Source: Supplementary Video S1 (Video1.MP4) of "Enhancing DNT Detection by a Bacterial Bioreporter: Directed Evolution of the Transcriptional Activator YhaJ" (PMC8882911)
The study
The authors engineer Escherichia coli as a light-emitting sensor for 2,4-dinitrotoluene (DNT), a chemical found above buried landmines. They randomly mutate yhaJ, a transcriptional activator gene, and its promoter, and test the resulting sensor strains.

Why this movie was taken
It tests one third-round variant, G3b, on sand. The strain lacks its chromosomal yhaJ and carries a plasmid with the variant yhaJ and a yqjF promoter version (C55) fused to Photobacterium leiognathi luxCDABEG, so light reports promoter activity. Bacteria were immobilised in alginate beads about 4 mm wide and spread over a 20 x 28 cm sand container. DNT crystals (0.1, 0.3 and 1 g) had been buried at three places 5 months earlier; yellow labels mark these and a control area (presumably without DNT). The view is a single panel, from a camera 1 m above, in the dark at room temperature: 4 s exposures every 15 min, for about 9 h. Light appears blue; whether this is true colour is not stated. Clock: h:min. Scale bar 5 cm.

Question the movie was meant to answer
Where and when do the beads emit light, and does this differ between the labelled areas?

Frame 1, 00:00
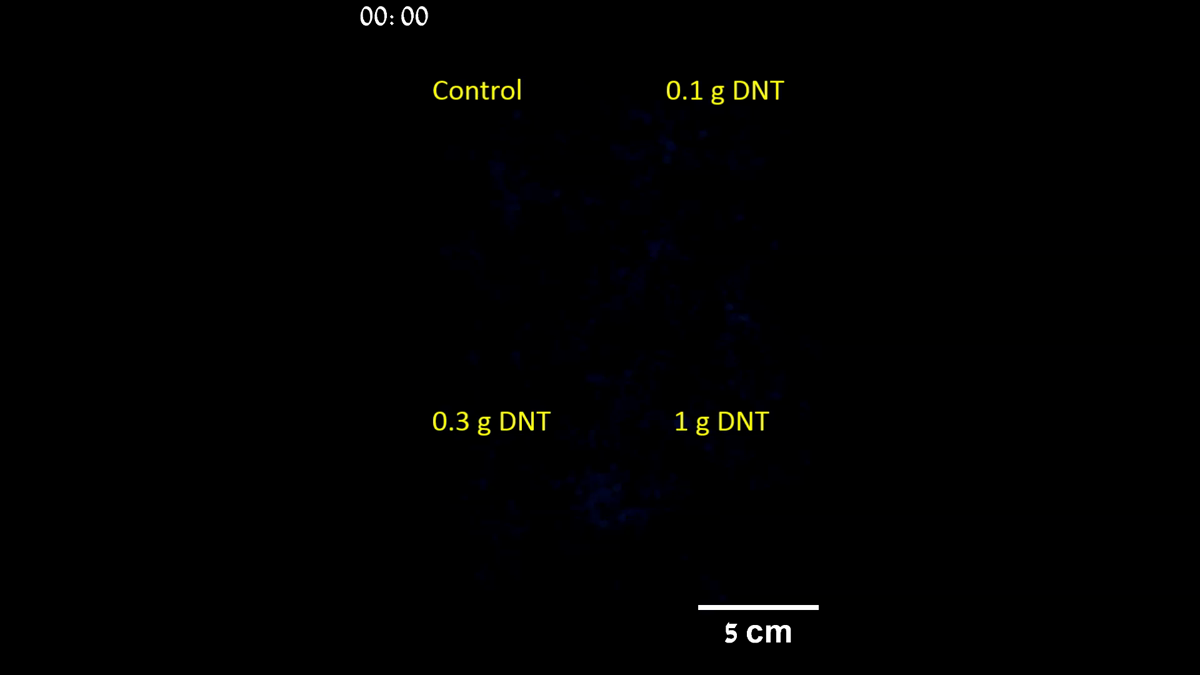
Each alginate bead holds a population of E. coli that works as a small chemical detector. DNT escaping from the buried crystals should move through the sand as vapour or dissolved in moisture, then diffuse through the porous gel into the cells. Other work suggests that the cells first convert DNT into hydroxylated products, such as trihydroxytoluene, and that YhaJ, a LysR-type regulator, responds to these rather than to DNT itself. Activated YhaJ turns on the C55 yqjF promoter, here driving lux. LuxAB luciferase then emits light by oxidising reduced flavin and a fatty aldehyde; LuxCDE makes the aldehyde and LuxG supplies the flavin. Light therefore requires oxygen and active metabolism as well as an active promoter. The experiment asks whether the cells can report, by place and time, DNT buried five months ago.

At 00:00 the promoter is close to its resting state. The beads give only very faint, scattered light, including near the control label, and the largest dim cluster lies between the 0.3 g and 1 g areas rather than clearly over either one. This is probably basal leakage, uneven where beads are denser or cells more active; very early induction cannot be excluded. No DNT-specific pattern is visible yet.

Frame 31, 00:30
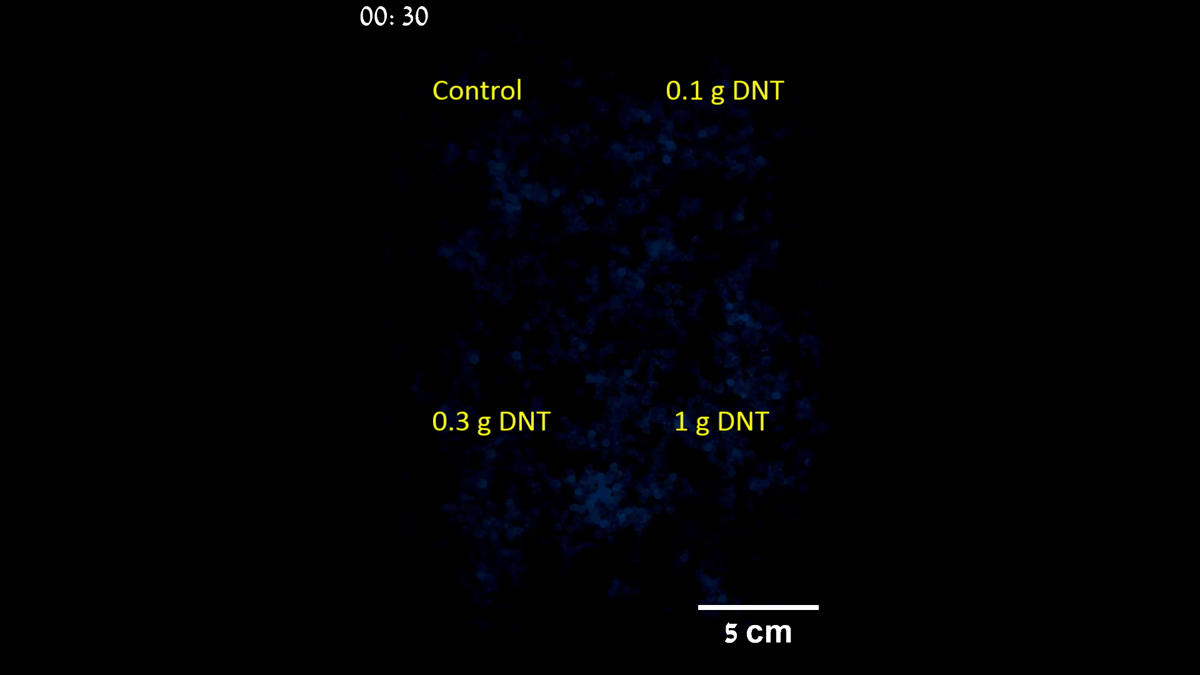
The bacteria are raising their light output across the whole sand bed, without yet distinguishing the DNT sites from the control. Emission climbs through both 15-min steps, and beads below the control label brighten along with those around the DNT labels. The brightest group still lies between the 0.3 g and 1 g areas. Because the patches that glowed faintly at the start mostly remain the strongest, the cells seem to be amplifying an existing pattern rather than answering a new local source, which supports the earlier reading of uneven basal activity.

A likely cause is metabolic recovery after the beads were spread: cells that are warming or better oxygenated would make more reduced flavin and aldehyde, while leaky C55 transcription adds luciferase. DNT spread widely through the sand over five months could also contribute. A few beads near the 1 g site have brighter rims, perhaps because surface cells get more oxygen, though refraction at the gel edge could look the same.

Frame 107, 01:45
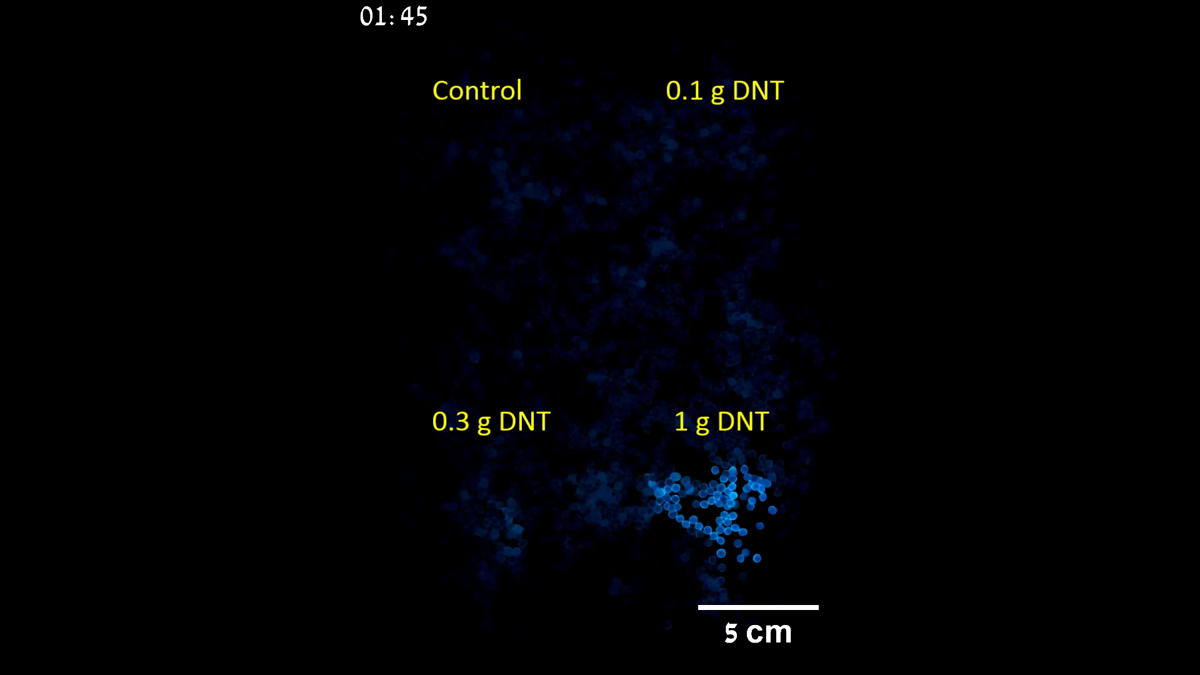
The cells over the 1 g DNT are now switching on the C55 promoter, the first response clearly tied to a buried source. Beads below that label, almost dark at 00:30, begin to glow at 00:45 and brighten at every step, overtaking the old brightest group by about 01:00. Light also appears in more beads outward, toward that group, as expected if DNT is most concentrated over the crystals and beads farther out take longer to reach an inducing dose. The lag probably combines diffusion into the gel, conversion of DNT to the YhaJ inducer, and synthesis of luciferase.

A smaller group near 0.3 g starts to rise at about 01:30 and is clear by 01:45, hinting at dose dependence. Basal light elsewhere sags after 00:45, then partly recovers at 01:45 at all sites together, leaving control beads near their 00:30 level and 0.1 g beads slightly above it. Such a small, shared rise looks like metabolism, temperature or display scaling rather than DNT, and it is far too weak to explain the 1 g response. Many induced beads have bright rims, perhaps because outer cells receive DNT and oxygen first, though refraction remains possible.

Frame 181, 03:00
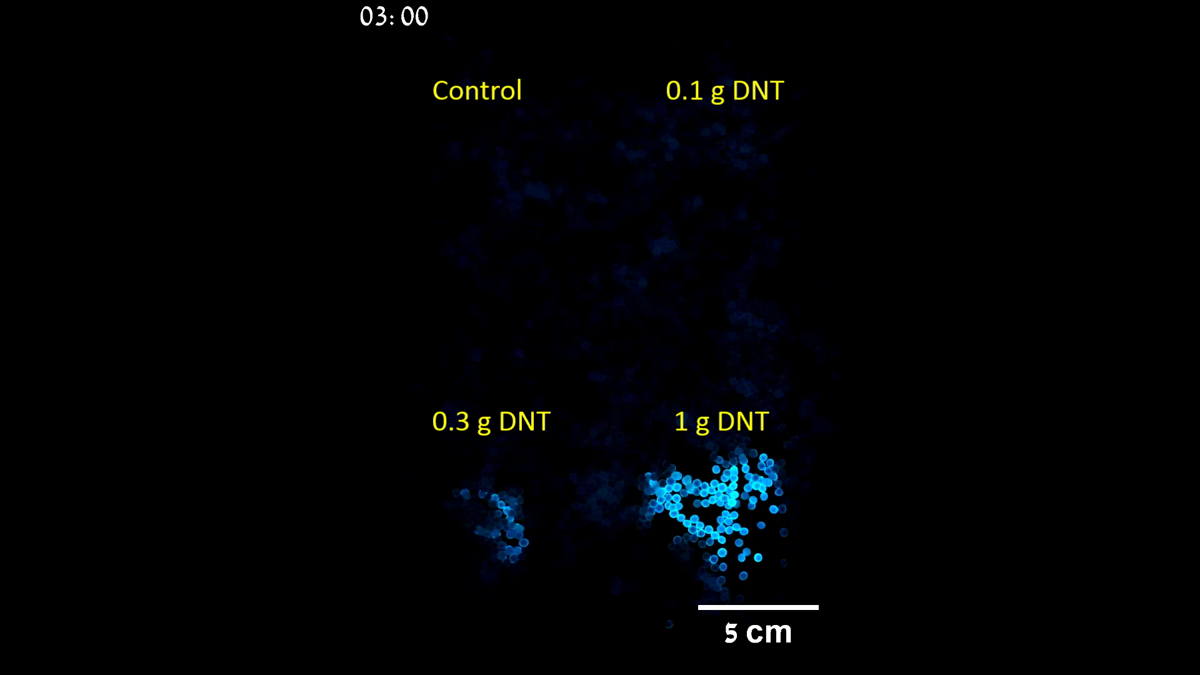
The cells over the 1 g DNT keep C55 active and are probably still accumulating luciferase, since their beads brighten through 03:00. The 0.3 g cells now clearly respond too, later and more weakly, which supports the hint of dose dependence.

Recruitment is local: dim beads within and along the margins of both groups brighten, so the strongly lit area grows from about 8 to 11 square centimetres over 1 g and from 0.3 to about 2 over 0.3 g. The once-bright group between them fades instead of inducing. The DNT gradient is therefore probably steep, dropping below the inducing dose within a few centimetres.

Control beads, and most 0.1 g beads, hold their small recovery until about 02:15 and then dim. One or two 0.1 g beads gain faint rims at 03:00 while their neighbours fade, too weak yet to count as detection. Uninduced cells may be running short of reducing power or aldehyde, unless display rescaling lowers the background.

Many induced beads keep bright rims. A small molecule should cross 2 mm of gel in roughly an hour or less, so slow DNT entry alone now seems less likely than oxygen-limited cores, DNT consumption by outer cells, or refraction.

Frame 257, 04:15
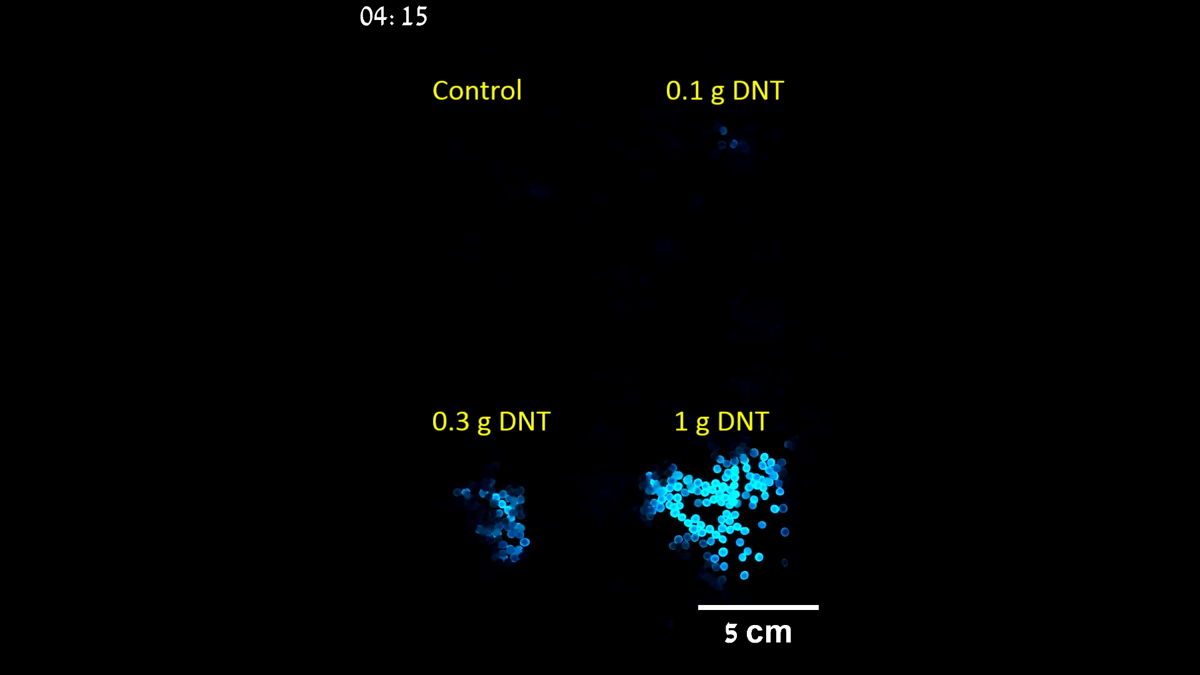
The cells over the 0.1 g DNT now appear to be inducing C55. From about 03:30, three or four neighbouring beads brighten step by step while beads around them fade, so 0.1 g is no longer undetected. All three sources have now responded in order of dose, first 1 g, then 0.3 g, then 0.1 g, with smaller amounts lighting fewer beads. Less DNT at the surface probably means less YhaJ inducer and slower luciferase build-up, so emission takes longer to rise above basal light.

The 1 g cells keep brightening, and dim beads at the group's edge gain light, but the group barely widens. Many centres there approach the brightness of their rims, perhaps through continued induction inside, though the rims are at the top of the display range and saturation could hide the difference. The 0.3 g cells also keep rising, their displayed light as a group up by roughly two-fifths since 03:00.

Control beads and the group between the DNT sites fade almost to darkness. Basal light may be lost as metabolism slows, with induced cells offsetting this by making more luciferase; a raised display threshold could exaggerate the fade.

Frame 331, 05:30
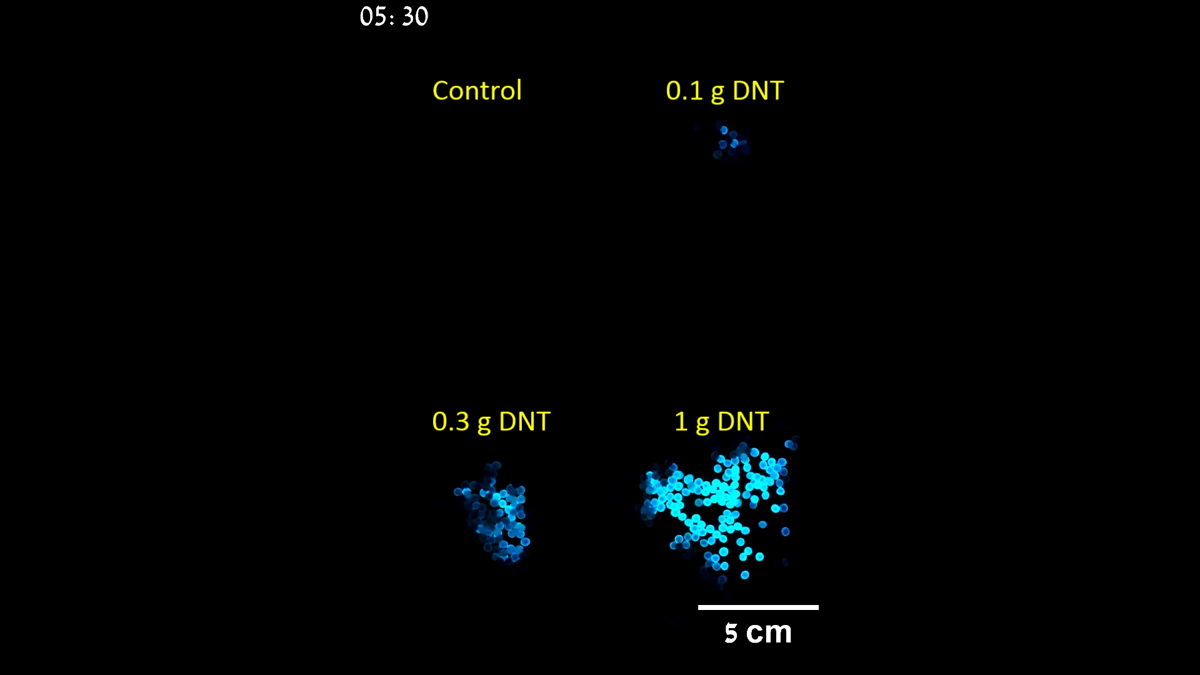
The cells over the 0.1 g DNT are still being recruited, which strengthens the case for true induction there: neighbours of the first responders gain light from about 04:30 to 05:00, giving roughly six or seven clearly visible beads by 05:30, while similarly dim beads elsewhere go dark. Since a uniform display change could not do both, more cells at this weak source are probably accumulating enough YhaJ inducer and luciferase to exceed basal light.

Over 0.3 g, most beads brighten, and dim ones inside the group and along its near-label edge become visible, so its displayed light rises by about two-fifths although its outline hardly widens. The 1 g cells still gain slowly, but many rims are saturated, so their true rise cannot be read. At that group's margins a few beads climb steeply, especially near the label and on the sparse side, while the dim cluster at the end far from the label fades. The limit of the inducing zone is therefore nearly fixed, with beads close to it gaining or losing light one by one.

Control cells and those between the sources give no visible light by about 05:00, so basal emission has fallen below display threshold and only DNT sites remain lit.

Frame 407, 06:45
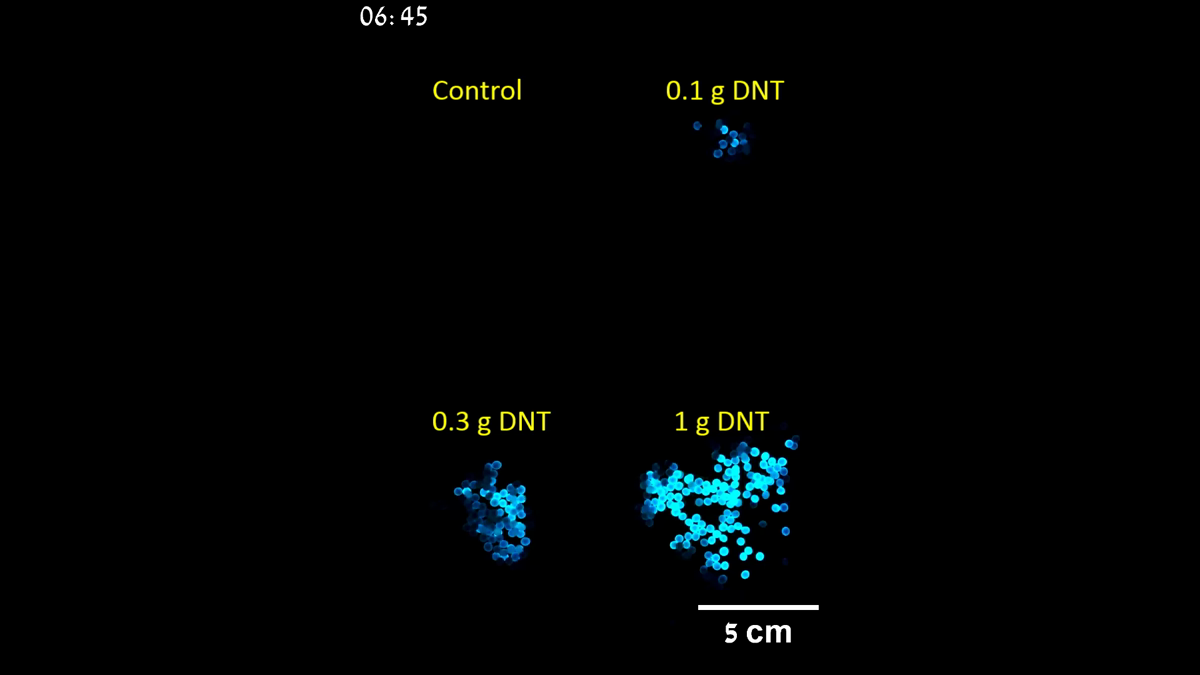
The 1 g cells reach a plateau, while cells over both weaker sources are still raising their output. Over 0.1 g, an outlying bead that was barely visible at 05:30 brightens to clear emission by about 06:15. Several dim neighbours also gain light, bringing the group to roughly ten visible beads. This late rise suggests that, at a weak DNT supply, YhaJ inducer and luciferase take hours to build up enough for emission to show.

Over 0.3 g, most beads brighten, strongly in the half nearest the label and little in the half farther from it, and the group's displayed light rises by about a quarter within nearly the same outline. The 1 g group gives its highest displayed light at about 06:00 to 06:15 and then slips very slightly, with about as many beads falling as rising by 06:45; saturation could hide earlier changes. A few edge beads near that label gain light, while one isolated bead on the group's sparse side fades steadily almost to darkness. Its cells have probably lost metabolic capacity, perhaps through local drying, since neighbouring beads stay lit.

Control cells remain dark, so detectable emission is still confined to the three buried sources.

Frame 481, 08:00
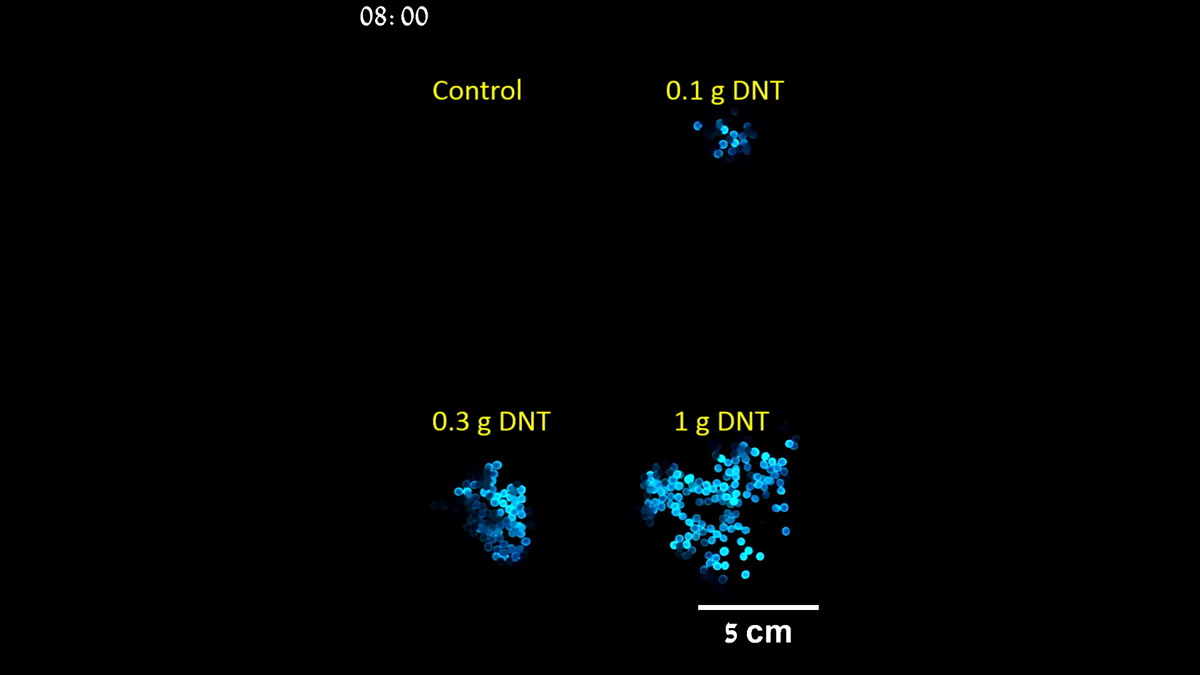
The cells over 1 g DNT have passed their peak and are losing output, while those over the weaker sources still gain. From about 07:00, many 1 g beads dim step by step, with centres darkening more visibly than rims, and the group's displayed light falls by about a sixth between 06:45 and 08:00.

Because 0.1 g and 0.3 g beads brighten meanwhile, neither display rescaling nor a shared drop in temperature explains the fall. The longest and most strongly induced cells may be exhausting reducing power, aldehyde or oxygen, or suffering from DNT and its products. Crowded beads dim most, and several well-separated ones on the sparse side stay bright, which fits local oxygen or nutrient competition. However, the crowded beads also tended to induce earliest, and late responders at the margins dim least, so a longer or stronger exposure fits almost as well. Darker centres suit oxygen shortage too, though loss of saturation could simply unmask refraction at the rims.

Over 0.1 g, dim peripheral beads keep joining. Over 0.3 g the near-label half still brightens and a few faint outlying beads become clearer, while the half farther from the label has stopped gaining. Control cells stay dark.

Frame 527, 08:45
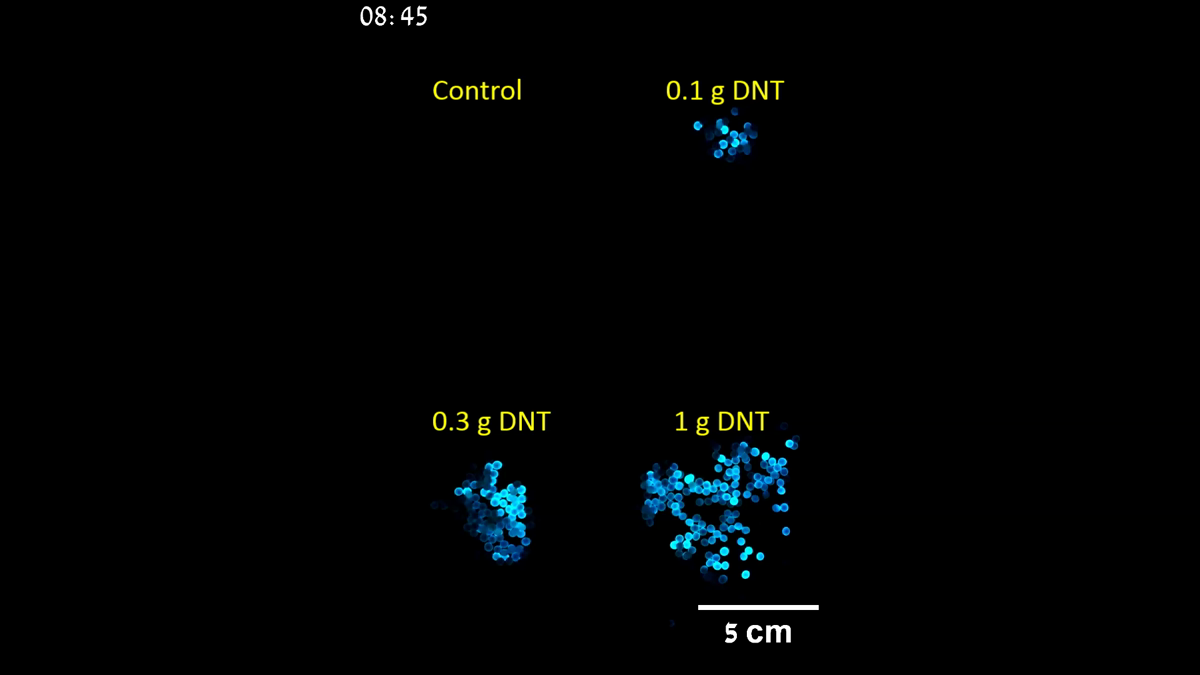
The 1 g cells keep losing output, and the 0.3 g group has stopped gaining as a whole, while 0.1 g cells still brighten. Over 0.3 g, beads in the half farther from the label dim a little, offset by beads near the label that still rise. Loss of light may therefore follow the same dose order as induction, although at 0.3 g it has barely begun. Many 1 g beads dim at each step, leaving darker centres inside brighter rims, yet most of the well-separated beads on the sparse side stay bright. Crowding and early induction go together here, so local competition for oxygen or nutrients and longer exposure to DNT and its products both remain possible. The dimming 0.3 g beads are not the most crowded ones, which argues against crowding as the only cause.

Over 0.1 g, a faint bead near the label and several dim peripheral ones become clearer, so cells there are probably still accumulating luciferase. A lone bead about 2.5 cm beyond the 1 g group shows faintly again, having glowed weakly at about 02:00 to 04:00 and then faded. It may be sensing a low dose, or simply be unusually leaky or variable in metabolism.

Control cells remain dark, so the sensor still marks all three burial sites.

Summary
The E. coli in each bead act as a DNT detector. Other work suggests that they convert DNT to hydroxylated products that activate YhaJ, which switches on the C55 yqjF promoter (PMC5031710, PMC12781885). Lux enzymes then make light, provided the cells have oxygen, reduced flavin and aldehyde.

At 00:00 to 00:30 the cells glowed weakly across the sand, control included, probably from leaky expression and metabolic recovery. Cells over 1 g DNT began inducing at about 00:45 and dominated by 01:45. The 0.3 g cells began to respond at about 01:30 to 01:45, were clear by 03:00 and kept rising until about 08:00. The 0.1 g cells rose clearly from about 03:30, after the faintest signs at 03:00, and were still recruiting beads at 08:45. Light elsewhere, including the control, dipped, partly recovered at about 01:45 to 02:15, and fell below visibility by about 05:00. Each responding group stayed compact, which suggests a steep DNT gradient. The 1 g group peaked at about 06:15, and from about 07:00 many of its beads dimmed, perhaps through shortage of oxygen or substrate, or toxicity. By 08:45 the 0.3 g group had levelled off, while the 0.1 g group still brightened.

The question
The beads emit sustained light only below the three DNT labels, and the areas clearly differ. Onset follows dose: about 00:45 for 1 g, 01:30 to 01:45 for 0.3 g and 03:00 to 03:30 for 0.1 g. Fewer beads light at smaller amounts: at 08:45 the strongly lit areas are about 12, 6 and 1.6 square centimetres. Control cells show only early, faint light. The 01:45 frame shows the 1 g response, 04:15 shows all three, and 06:45 and 08:45 show them against a dark control.

The movie answers where and when clearly. It supports dose dependence only partly, because each amount has one site, bead density and burial conditions may differ, and saturation or display scaling limits intensity comparisons.

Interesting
First, many 1 g cells lose light after 07:00. Crowded beads dim most, but they also tended to induce earliest, so oxygen or nutrient competition and longer DNT exposure cannot be separated here; one isolated bead also went dark. In related beads, packing in more cells lowered the signal, possibly through oxygen limitation (PMC8961053). The decline is fairly certain, its cause is not. Vary bead spacing and DNT dose, add oxygen or decanal, and count viable cells.

Second, basal light rises everywhere, then fades by about 05:00. Uninduced cells may recover briefly and then run short of reducing power or aldehyde. I am moderately sure the fade is biological, since display rescaling could contribute. Compare raw photon counts with a constitutive lux strain, on DNT-free sand.

Third, neighbouring beads over one source differ strongly, and 0.1 g beads join one by one over hours. Patchy DNT supply, cell number or moisture could set when each bead becomes visible. The variation is clear, its source is a guess. Measure DNT, cell number and water in individual beads, and expose matched beads to uniform DNT vapour.

